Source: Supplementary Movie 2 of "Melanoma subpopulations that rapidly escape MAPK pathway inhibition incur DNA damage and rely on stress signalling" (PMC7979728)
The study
The authors film and track single human melanoma cells carrying BRAF V600E over several days in the BRAF inhibitor dabrafenib, and ask how individual cells respond.

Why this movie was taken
It shows example single cells behind the CDK2 activity measurements. A375 cells express DHB-mCherry (grey, top panel), a CDK2 sensor read as the cytoplasm-to-nucleus signal ratio: a higher ratio means higher CDK2 activity. Cells are treated with 10 µM dabrafenib. The movie description says drug was present from the start; the general methods describe 18 h of imaging before drug, so the exact time of addition is unsure. Two cells are followed one after the other: yellow arrow (black trace below), then red arrow (red trace). Red dots mark mitosis. The methods give one image per 15 min, 10x objective. The clock (hours) is printed above the image and restarts for the second cell; the graph axis runs to about 130 h. No scale bar.

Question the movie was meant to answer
How do CDK2 activity and division change over time in individual cells exposed to dabrafenib, and do the two marked cells behave alike?

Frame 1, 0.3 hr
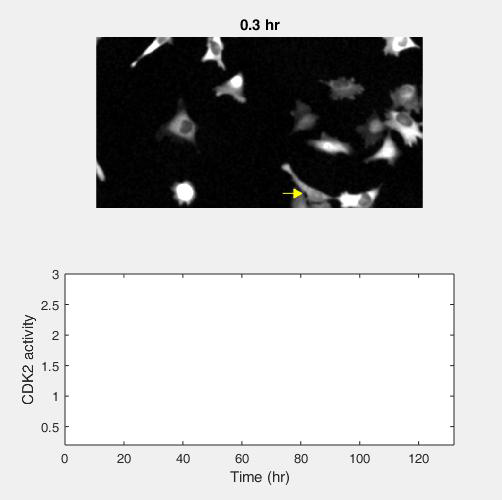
These are A375 melanoma cells whose BRAF V600E signals through MEK and ERK without needing growth factors. ERK normally sustains cyclin D, which with CDK4/6 starts to inactivate Rb; E2F then induces cyclin E, and CDK2 carries the cell into S phase. DHB-mCherry reports that last step: unphosphorylated sensor sits in the nucleus, and as CDK2 phosphorylates it, it is exported to the cytoplasm. Dabrafenib should cut the pathway at BRAF, so the experiment asks whether each cell's CDK2 falls, stays low, or recovers enough for division.

At 0.3 h the population is unsynchronised. Several cells have nuclei clearly darker than their cytoplasm, so CDK2 is active and they are probably in S or G2; others, such as the triangular cell with a brilliant nucleus, hold the sensor in the nucleus, as expected in G1 or quiescence. One rounded, bright cell may be in mitosis, though a dying or loosely attached cell could look similar. Overall brightness varies with sensor expression, so only the ratio within each cell is informative. The arrowed cell is spread, with a long process, and its nucleus barely stands out, suggesting intermediate CDK2 activity; its trace is still empty. Nothing here yet shows a drug effect: this mixture could precede the drug or reflect cells only just exposed.

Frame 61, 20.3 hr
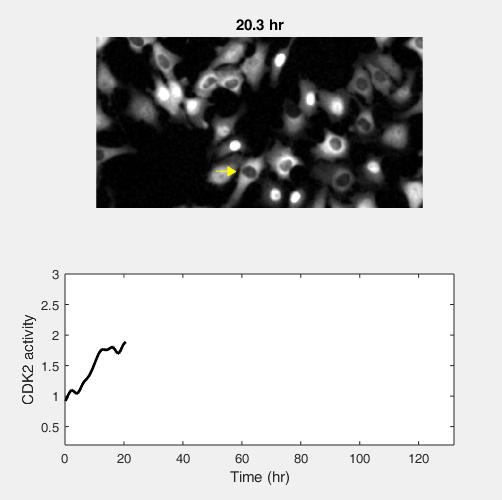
The arrowed cell is advancing through its cycle: its nucleus has emptied of DHB while its cytoplasm stays bright. CDK2 activity starts near 0.95, confirming the intermediate state, pauses near 1.1 until about 4 h, then climbs to 1.75 by 12 to 13 h and hovers there, ending near 1.9. Such a sustained rise suggests S phase, then late S or G2. No mitosis is marked yet. If drug was present throughout, CDK2 and E2F were probably already reinforcing each other; in other cells CDK2 still leans on CDK4/6 through S and G2, and a cell losing its mitogen signal cycles on only if it reaches mitosis before CDK2 decays (PMC10338338).

Its neighbours diverge. Through about 10 h most show dark nuclei, but from about 14 h a growing number hold the sensor in the nucleus, the first as an adjacent pair. A rounded cell beside the arrowed one at 10.3 h was probably dividing: two cells take its place by about 12 h, and one of them keeps a bright nucleus from about 14 h to the end of the interval. These low-CDK2 cells may be daughters that dabrafenib keeps from re-entering the cycle, but ordinary newborn G1 cells look the same; only how long CDK2 stays low can tell.

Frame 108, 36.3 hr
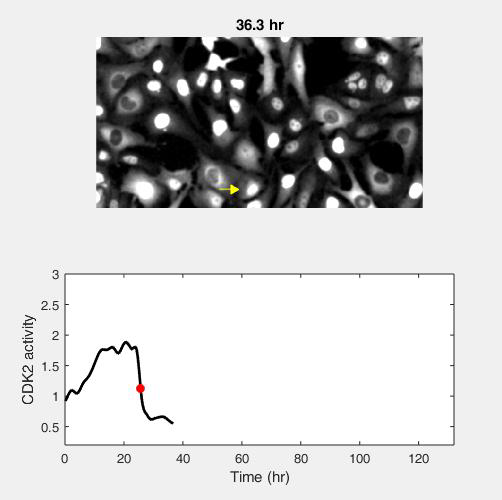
The arrowed cell has divided, and its tracked daughter has settled into a low-CDK2 state. The parent rounded up at about 25.5 h, where mitosis is marked. CDK2 activity fell from about 1.8 to 0.65 by 28 to 29 h, then stayed near 0.6, ending around 0.56. With the nuclear envelope open, the ratio is unreliable in mitosis, but the later low is real: DHB is concentrated in the daughter's nucleus. Cyclin A destruction and phosphatases probably reset the sensor; weak ERK signalling would then leave too little cyclin D, with p27 possibly helping, to restart CDK2.

About ten hours without a rise favours arrest over a brief G1, though a long G1 remains possible. Most neighbours now also hold DHB in their nuclei. This shift began around 14 h, which fits drug present from the start better than drug added near 18 h, and crowding is an unlikely cause because the authors' untreated cells keep dark or even nuclei at higher density. Responses are not uniform: the cell beside the daughter went from even sensor to a dark nucleus by 28 h, so CDK2 rose there. Farther off, two adjacent dark-nucleus cells divide abnormally at about 28 to 29 h, splitting into several bright lobes and leaving clusters of small nuclei, probably after multipolar or failed division.

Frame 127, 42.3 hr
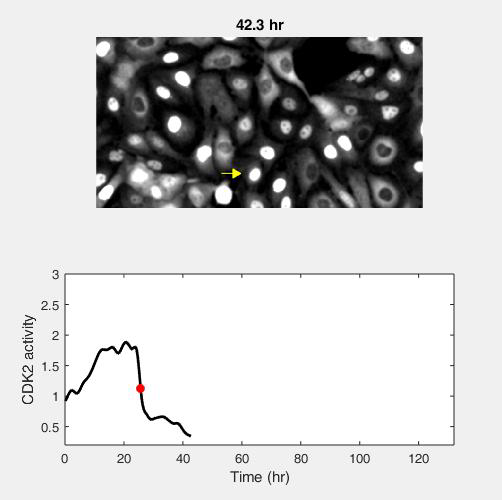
The daughter cell is sinking deeper into its low-CDK2 state. Its CDK2 activity held near 0.55 until about 38 h, then slid to 0.35 by 42 h, as DHB became more concentrated in the nucleus against a dim cytoplasm. Nearly 17 h after mitosis, falling activity makes a merely long G1 less likely. Probably cyclin D is being depleted and p27 is building up, so Rb stays active, E2F stays off and cyclin E is not replaced; the sensor alone cannot tell reversible quiescence from lasting arrest.

Its CDK2-high neighbour took the opposite course: after at least 12 h with a dark nucleus, it lost its nuclear boundary around 41.7 h and rounded up by 42.3 h, so it is probably entering mitosis. Another dark-nucleus cell, beside the cell-free gap, contracts at about 40 h, is rounded by 41 h, becomes two bright bodies by 41.7 h and then spreads again, which suggests division. If drug was present from the start, as the movie description says, these cells are still cycling about 40 h into treatment, though whether they resisted arrest or escaped it is unclear.

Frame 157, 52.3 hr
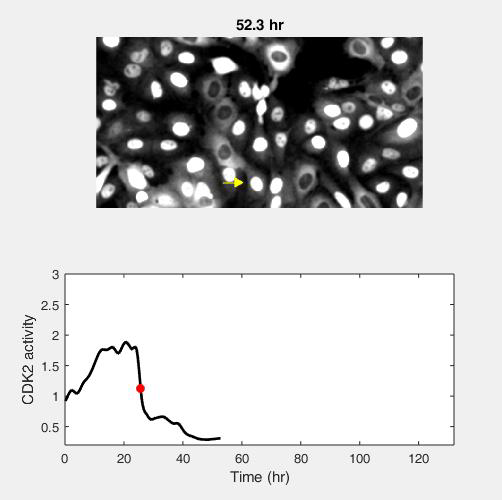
The arrowed daughter has reached the floor of its CDK2-low state. Its activity eased from 0.35 to about 0.29 by 47 h and has stayed near 0.3, with DHB packed into the nucleus. Almost 27 h after mitosis, this supports sustained cell-cycle exit, probably with Rb active and CDK2 held down by low cyclin levels and p27. A flat trace at the sensor's lower limit cannot reveal how deep or reversible that exit is.

Other cells keep cycling. The rounded neighbour is replaced by a spread cell that has a bright nucleus by about 49 h, probably a daughter whose CDK2 has fallen. A dark-nucleus spindle cell by the cell-free gap rounds at 51 h and appears as separate bright bodies by 52.3 h, probably dividing. Two dim cells nearby go from even sensor to dark nuclei by 47 h, so CDK2 is newly rising there, suggesting that some cells still activate the G1/S switch, perhaps through residual or recovered ERK signalling.

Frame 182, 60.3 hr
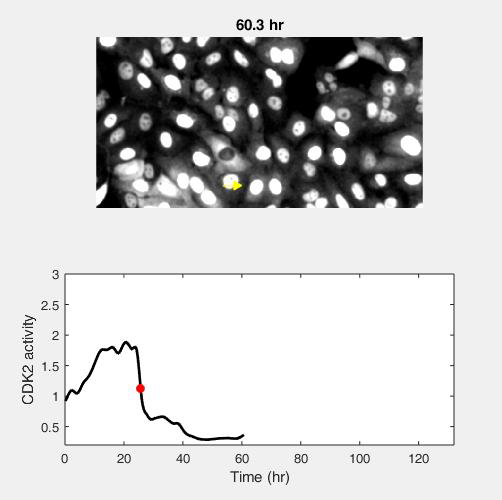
The arrowed daughter remains in its CDK2-low state, now almost 35 h after mitosis. Its activity stays near 0.3 until about 59 h and then edges up to 0.36 with DHB still packed into the nucleus. That rise is too small to tell early cyclin E/CDK2 reactivation from measurement drift; a climb over the next hours would show that the exit is reversible.

Around it, CDK2-high cells complete their cycles. The dark-nucleus cell on its far side rounds at about 53 h, and the bright one by the cell-free gap at about 53.7 h. Two in the adjacent column round one after the other, at 57 and 57.7 h, and small paired nuclei follow, so both probably divided; another across the gap rounds at about 59.7 h and leaves two bright nuclei. The products hold DHB in their nuclei, as expected after mitosis. The gap cell's two touching nuclei share one apparent cell body, so incomplete cytokinesis is possible. Few dark nuclei remain, which suggests that new entries into S phase are not replacing those lost to mitosis.

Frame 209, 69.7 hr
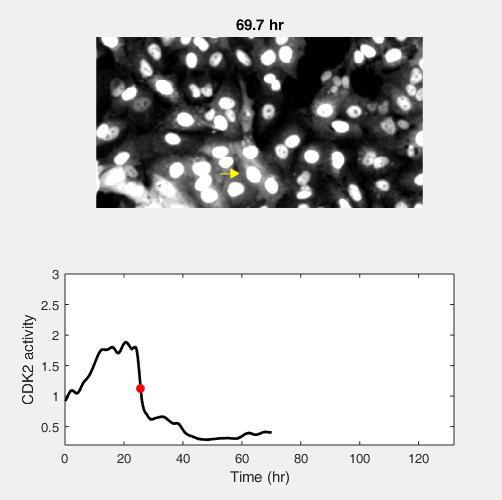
The arrowed daughter stays out of the cycle, now about 44 h after mitosis. Its CDK2 activity reached about 0.4 by 62 h and has only wavered there, while DHB stays packed in the nucleus. The earlier upturn has therefore not become a committed rise: E2F and cyclin E have probably not entered the feedback that drives S phase. Nearby bright cytoplasm could also have inflated the ratio slightly.

Just above it, the last conspicuous dark-nucleus cell follows the other path. It contracts into a bright body by 62 h, spreads from about 64 h, and two nuclei regain DHB by 67 h, which fits mitosis followed by CDK2 reset, though cytokinesis is unclear.

A neighbouring spindle cell abruptly loses its strong nuclear DHB between 62 and 64 h, then keeps an almost even distribution. CDK2 reactivation is possible, but nuclear-envelope rupture or damage could explain such a fast change. Most cells remain CDK2-low, which fits continued suppression of cycle entry.

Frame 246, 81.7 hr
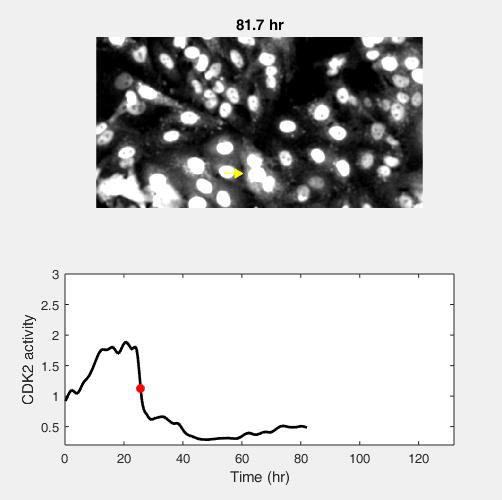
The arrowed daughter is still out of the cycle, about 56 h after mitosis, despite another small upward step in its sensor. CDK2 activity rises from about 0.4 to 0.5 by 74 h, then levels off while DHB stays strongly nuclear. That is below the 0.6 it held soon after division and far from its parent's climb towards 1.8. Residual cyclin E/CDK2 activity may have crept up without triggering the Rb-E2F feedback that would carry it into S phase. However, its nucleus becomes pressed against neighbouring nuclei over this interval, so their signal may contaminate the cytoplasmic reading.

By the cell-free gap, several small nuclei share one cell until about 75 h. It appears to be one of the cells left with small nuclei by the abnormal divisions near 29 h, so faulty division explains them better than late nuclear fragmentation; the cell then contracts into an irregular bright mass, perhaps dying or detaching. The even-sensor spindle cell can no longer be followed after about 76 h, so its fate is unresolved. Most neighbours remain CDK2-low, with no clear new wave of cycle entry.

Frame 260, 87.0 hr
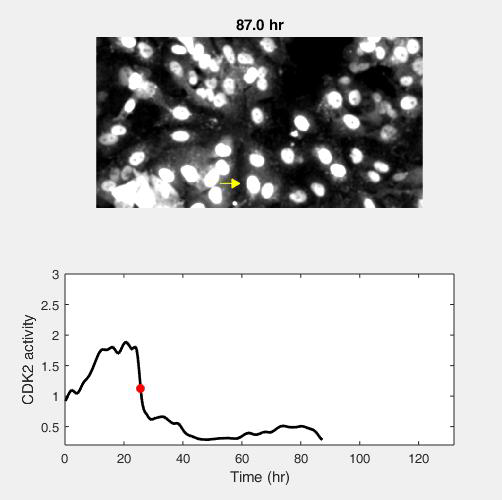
The arrowed daughter remains out of the cycle, about 61 h after mitosis, and its small CDK2 upturn has reversed. Activity falls from 0.5 to about 0.3, its earlier floor, with DHB still strongly nuclear. Any residual cyclin E/CDK2 rise therefore failed to engage the Rb-E2F feedback. The trace starts falling around 83 h, while its nucleus still touches its neighbours, but reaches the floor as they separate and the surrounding cytoplasm darkens by 87 h. This strengthens the suspicion that neighbouring signal inflated the ratio, although a genuine loss of weak CDK2 activity could contribute.

The contracted cell by the gap was probably not dying, as I suggested earlier: by 83 h it appears to have stretched out again, with several small nuclei visible by 85 h, consistent with multinucleation after faulty division. Bright fragments beside another cell from about 84 h may be debris from a dying cell, but their source is unclear. Most neighbours stay CDK2-low.

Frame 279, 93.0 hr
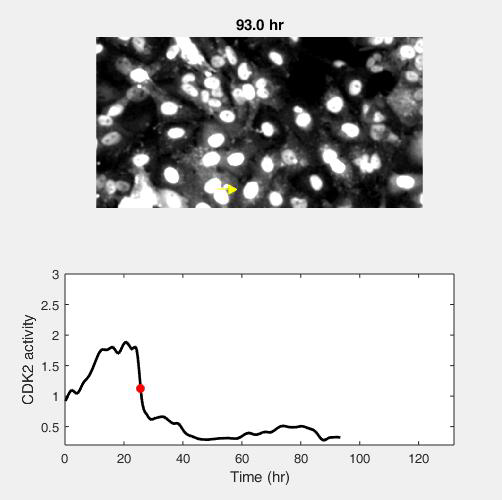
The arrowed daughter remains in its CDK2-low exit, now about 67 h after mitosis. CDK2 activity bottoms near 0.28 at 88 h, returns to about 0.33 and stays flat, while DHB remains concentrated in the nucleus. The nucleus is now mostly clear of its neighbours and the ratio has not climbed back, which further favours neighbouring signal as a source of the earlier 0.5 plateau. Rb is probably still active and cyclin E still low, but the floor cannot show whether the exit is reversible.

In the row above it, another cell loses much of its strong nuclear DHB between about 91 and 92.3 h, leaving a dim nucleus in a hazy cytoplasm. CDK2 reactivation could export the sensor, but so abrupt a change could also mean nuclear-envelope leakage or damage. The bright fragment seen earlier now stays with its neighbouring cell as both move; it first lay apart from that cell's nucleus and came into contact later, so adherent debris is likelier than a micronucleus. Most cells remain CDK2-low, without a broad wave of cycle entry.

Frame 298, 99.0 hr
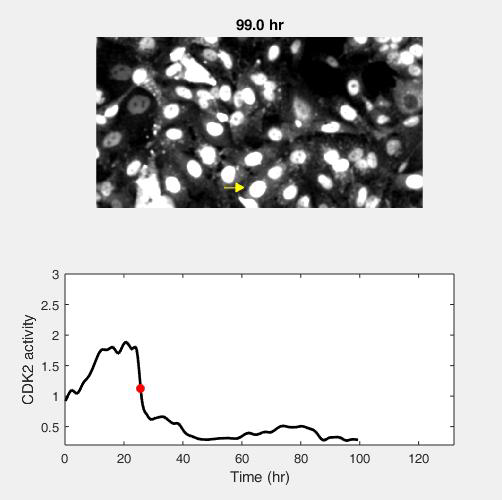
The arrowed daughter remains out of the cycle, now about 73 h after mitosis. Its CDK2 activity wavers between about 0.33 and 0.28, with DHB packed in the nucleus, so nothing suggests the cyclin E-CDK2 feedback is restarting.

The cell in the row above that lost nuclear DHB around 92 h has gradually regained much of it by 99 h. That favours a transient nuclear-envelope rupture, then repair and re-import, over CDK2 reactivation, which should have kept the sensor out.

The cell by the cell-free gap that carries the bright fragment behaves differently. Its nucleus fades conspicuously between about 96.3 and 97.7 h, but the display is saturated before then: the saturated part had already shrunk to about half by 95 h, and sensor stays spread through a hazy cytoplasm at 99 h. A loss over hours fits CDK2 gradually exporting DHB, as in the tracked cell's parent, better than sudden leakage. The fragment stays bright because it is probably debris on the cell, not part of its nucleus.

Beyond the gap, a cell with nearly even sensor now shows a dark nucleus, so two nearby cells may be reactivating CDK2. Most cells remain CDK2-low.

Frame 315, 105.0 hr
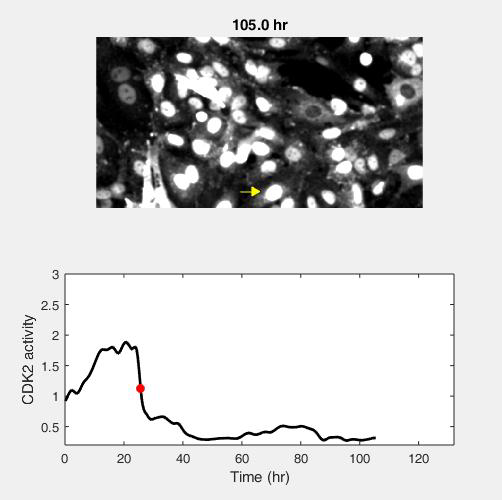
The arrowed daughter stays out of the cycle almost 80 h after mitosis, while another cell in the same drug is now clearly CDK2-active. The daughter's activity moves only from about 0.28 to 0.32, and DHB remains packed in its nucleus. A bright, elongated cell crawls past it between about 100 and 104 h without clearly lifting the ratio, so nearby signal does not always distort the reading, and a weak real CDK2 rise at 74 to 80 h remains possible.

The hazy cell near the gap goes on exporting DHB: its nucleus passes from even to darker than the cytoplasm by about 102 h and stays so. Leakage alone would only even out the sensor, so CDK2 has risen there after a long CDK2-low spell. Its bright fragment ends up against a neighbour's nucleus by 103 h, as loose debris would. The cell beyond the gap also keeps a dark nucleus. Probably enough ERK signalling or cyclin D has returned in these two to restart Rb-E2F feedback; in other BRAF-mutant melanoma lines phospho-ERK recovers under a BRAF inhibitor, yet only a minor population goes on through S phase (PMC2883709). Neither cell has visibly divided.

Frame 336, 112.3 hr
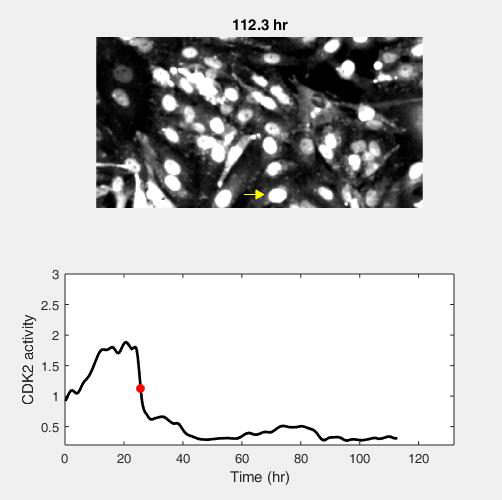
The arrowed daughter stays out of the cycle, almost 87 h after mitosis. Its CDK2 activity drifts to about 0.34 near 110 h and slips back to 0.31, with DHB still packed in the nucleus, so the Rb-E2F switch has probably stayed off.

The cell beyond the cell-free gap appears to reach mitosis first. Its nucleus stays dark to 109 h; at 109.7 h the cell draws in and loses its nuclear boundary, and by 110.3 h it is a large bright ball. It is an elongated body by 111 h, and two dimmer nuclei holding DHB lie there by 112.3 h, probably its daughters, though bright debris alongside hampers a firm match. A cell that was CDK2-low around 90 h has thus probably completed a cycle under drug.

The cell by the gap keeps CDK2 active: its nucleus stays dark for about ten hours in all, which fits passage through S phase. From about 109.7 h it pulls in its edges to short spikes, and by 112.3 h its still-dark nucleus looks smaller and displaced beside bright material. It has not rounded, so this could be preparation for division, stress or crowding by a neighbour.

Very bright spindle cells move among arrested neighbours, but their saturated signal hides their CDK2 state.

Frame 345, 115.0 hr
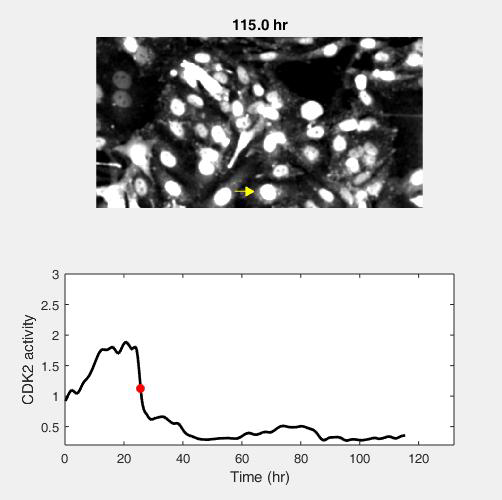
The CDK2-active cell by the cell-free gap now rounds up, probably entering mitosis, while the arrowed daughter stays arrested. The gap cell keeps its dark nucleus through 113.7 h; by 114.3 h that nucleus is no longer distinct, the sensor fills the shrinking body and the edges pull in, and by 115 h it is a compact bright ball. Losing the nuclear boundary just before rounding fits envelope breakdown under cyclin B-CDK1, followed by cortical contraction. About 12 h with a dark nucleus, after DHB export that had been building since the low 90s, leaves ample time for S phase and G2, so a cell that had been CDK2-low deep into treatment has probably re-entered the cycle and finished interphase. This favours preparation for division over the stress or crowding I considered earlier, but a dying cell can also round, and no daughters are visible yet.

The arrowed daughter, almost 90 h after mitosis, edges only from about 0.31 to 0.36 with DHB still nuclear, within its recent drift. The two cells' contrasting CDK2 states suggest that drug response varies from cell to cell.

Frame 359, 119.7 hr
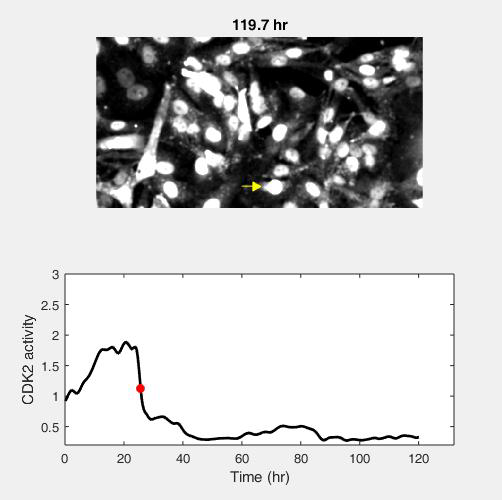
The cell by the cell-free gap has left its rounded state, most simply by completing mitosis. The compact ball at 115 h has become an irregular bright body by 115.7 h, with a dimmer nucleus newly visible beside it at the gap's edge. By 116.3 h the ball is gone and a bright, elongated body with fine processes lies on its other side. Rounding for only about an hour, then respreading, fits mitotic exit better than death. These may be the two daughters, but crowding prevents a firm match, and failed cytokinesis is possible. The gap-edge nucleus stays brighter than its cytoplasm to 119.7 h, the low-CDK2 state expected after mitosis; whether it will cycle again is unknown. The gap narrows as cells and processes extend across it, so spreading persists under drug.

The arrowed daughter remains out of the cycle about 94 h after mitosis: CDK2 activity slips from 0.36 to 0.33 with DHB still nuclear, so the last upturn was not re-entry.

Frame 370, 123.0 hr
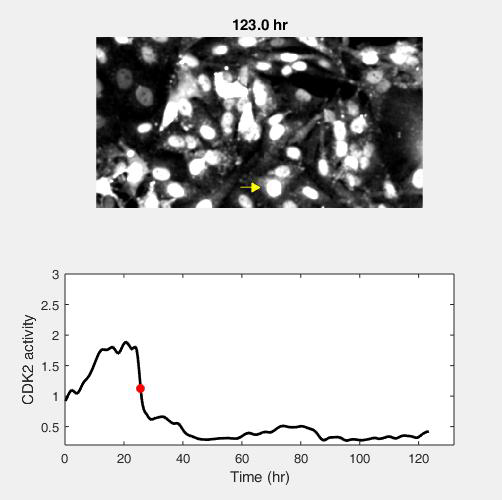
The arrowed daughter remains out of the cycle, almost 98 h after mitosis, though its CDK2 activity has begun another small upturn. The ratio climbs from about 0.33 to 0.42 after 120 h, the highest since the 0.5 plateau, and a faint haze brightens around the still DHB-rich nucleus. Weak cyclin E/CDK2 activity could be exporting a little sensor, but nearby cytoplasm may contribute, and similar rises have reversed before. It is well short of its parent's climb toward 1.8, so re-entry is not established.

Beyond it, a very bright spindle cell completes a migration step: its far end broadens into a lamella by 121 to 121.7 h, then by 123 h its rear has let go and its bright body lies near that front. Such front spreading and rear retraction probably reflect actin protrusion followed by myosin contraction. Motility thus continues under drug, while most neighbours hold DHB in their nuclei.

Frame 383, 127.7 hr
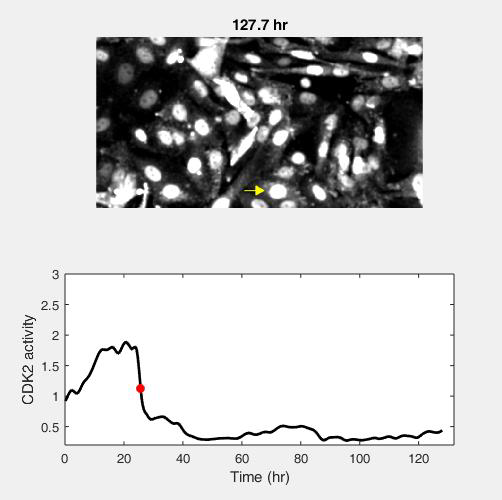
The arrowed daughter remains out of the cycle, about 102 h after mitosis, and its latest CDK2 upturn has flattened rather than taken off. Activity dips from about 0.42 to 0.40 by 126 h and ends near 0.44, with DHB still concentrated in the nucleus. Over a similar 8 h, its parent climbed from 1.1 to about 1.75, so the Rb-E2F switch has probably not flipped. A little cyclin E/CDK2 activity may have returned, but the recording is nearly at the end of the plotted axis and cannot show whether this would grow into re-entry.

Nearby, very bright cells remodel within hours: compact at 123 h, they put out short spikes by 124.3 h, then stretch into long spindles by 125.7 h. No rounding into a mitotic ball is seen, so this looks like protrusion and migration rather than division, though overlap hides where one cell ends. Most neighbours still hold DHB in their nuclei, so cycle arrest and active motility coexist under drug.

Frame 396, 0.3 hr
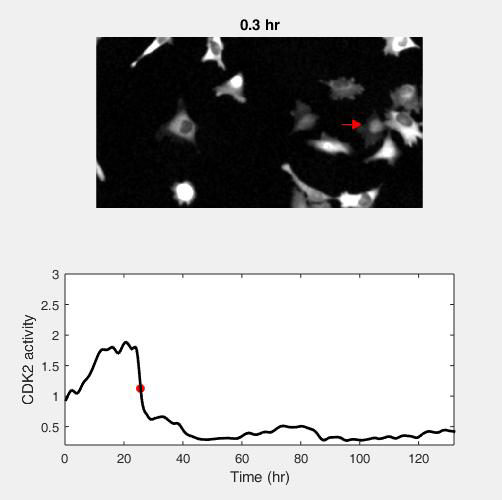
The first cell finishes its record out of the cycle, about 106 h after its only mitosis. Its last CDK2 upturn stalls, peaking near 0.44 at about 129 h and ending near 0.42 with DHB still packed in the nucleus, so any returning cyclin E/CDK2 activity did not engage the Rb-E2F switch before filming ended. This is a durable exit, but the recording cannot show whether it was permanent.

The clock then returns to 0.3 h in what appears to be the same field, with the triangular bright-nucleus cell and the rounded cell present again. The second tracked cell therefore shares the first one's drug exposure, and any difference in fate would point to cell state, lineage or local surroundings rather than dose. It is spread and dim, with DHB somewhat brighter in its nucleus than its cytoplasm, suggesting low CDK2 activity, probably G1 or quiescence. Its trace is still empty. If drug is already acting, a cell starting before the CDK2 rise should depend more on ERK and cyclin D than the first did.

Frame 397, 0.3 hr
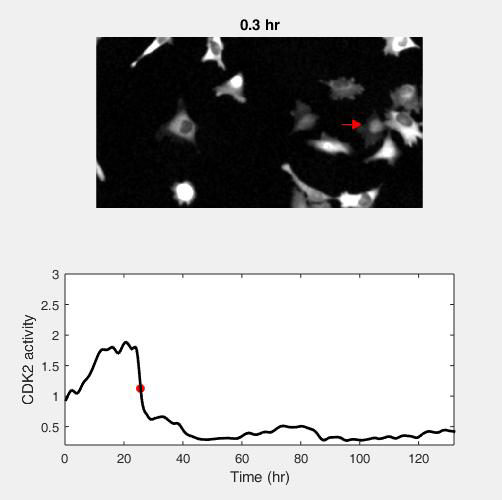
The second tracked cell has not visibly changed: the clock still reads 0.3 h, no time has elapsed, and its trace is still empty. It remains spread, with DHB somewhat brighter in the nucleus than in the cytoplasm, so low CDK2 activity, probably G1 or quiescence, is still only a reading from the image. The useful comparison is the starting point: the first cell began near 0.95 and was soon climbing toward 1.8, whereas this one appears to start lower. If its CDK2 rises and it divides despite dabrafenib, it must build cyclin D and E2F activity from a low state, unless the drug came later.

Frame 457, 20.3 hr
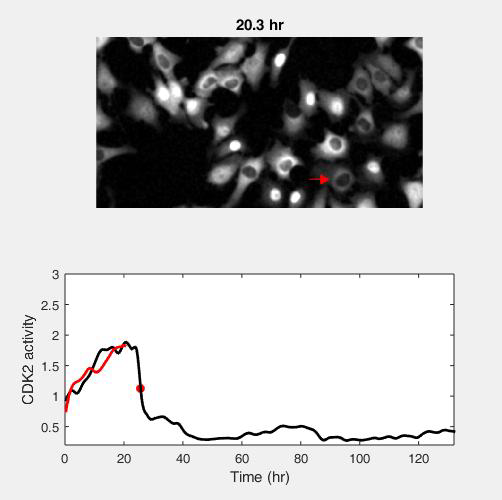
The second tracked cell has switched CDK2 on and is advancing through its cycle almost exactly as the first did. CDK2 activity starts near 0.75, lower than the first cell's 0.95, but reaches about 1.2 within 3 h as the nucleus loses DHB relative to the cytoplasm. After a small pause near 1.4 around 10 h, it climbs to about 1.85 by 20.3 h, leaving a clearly dark nucleus. That early rise corrects my suggestion of quiescence: this was more likely a G1 cell already beginning to commit, with Rb-E2F and cyclin E-CDK2 feedback probably taking hold, followed by S phase and perhaps G2.

No mitosis is marked yet, so the two cells have not diverged. If dabrafenib was present throughout, it did not stop this climb, perhaps because earlier ERK signalling had already supplied enough cyclin D; if drug came near 18 h, most of the rise preceded it. The real test is what follows division.

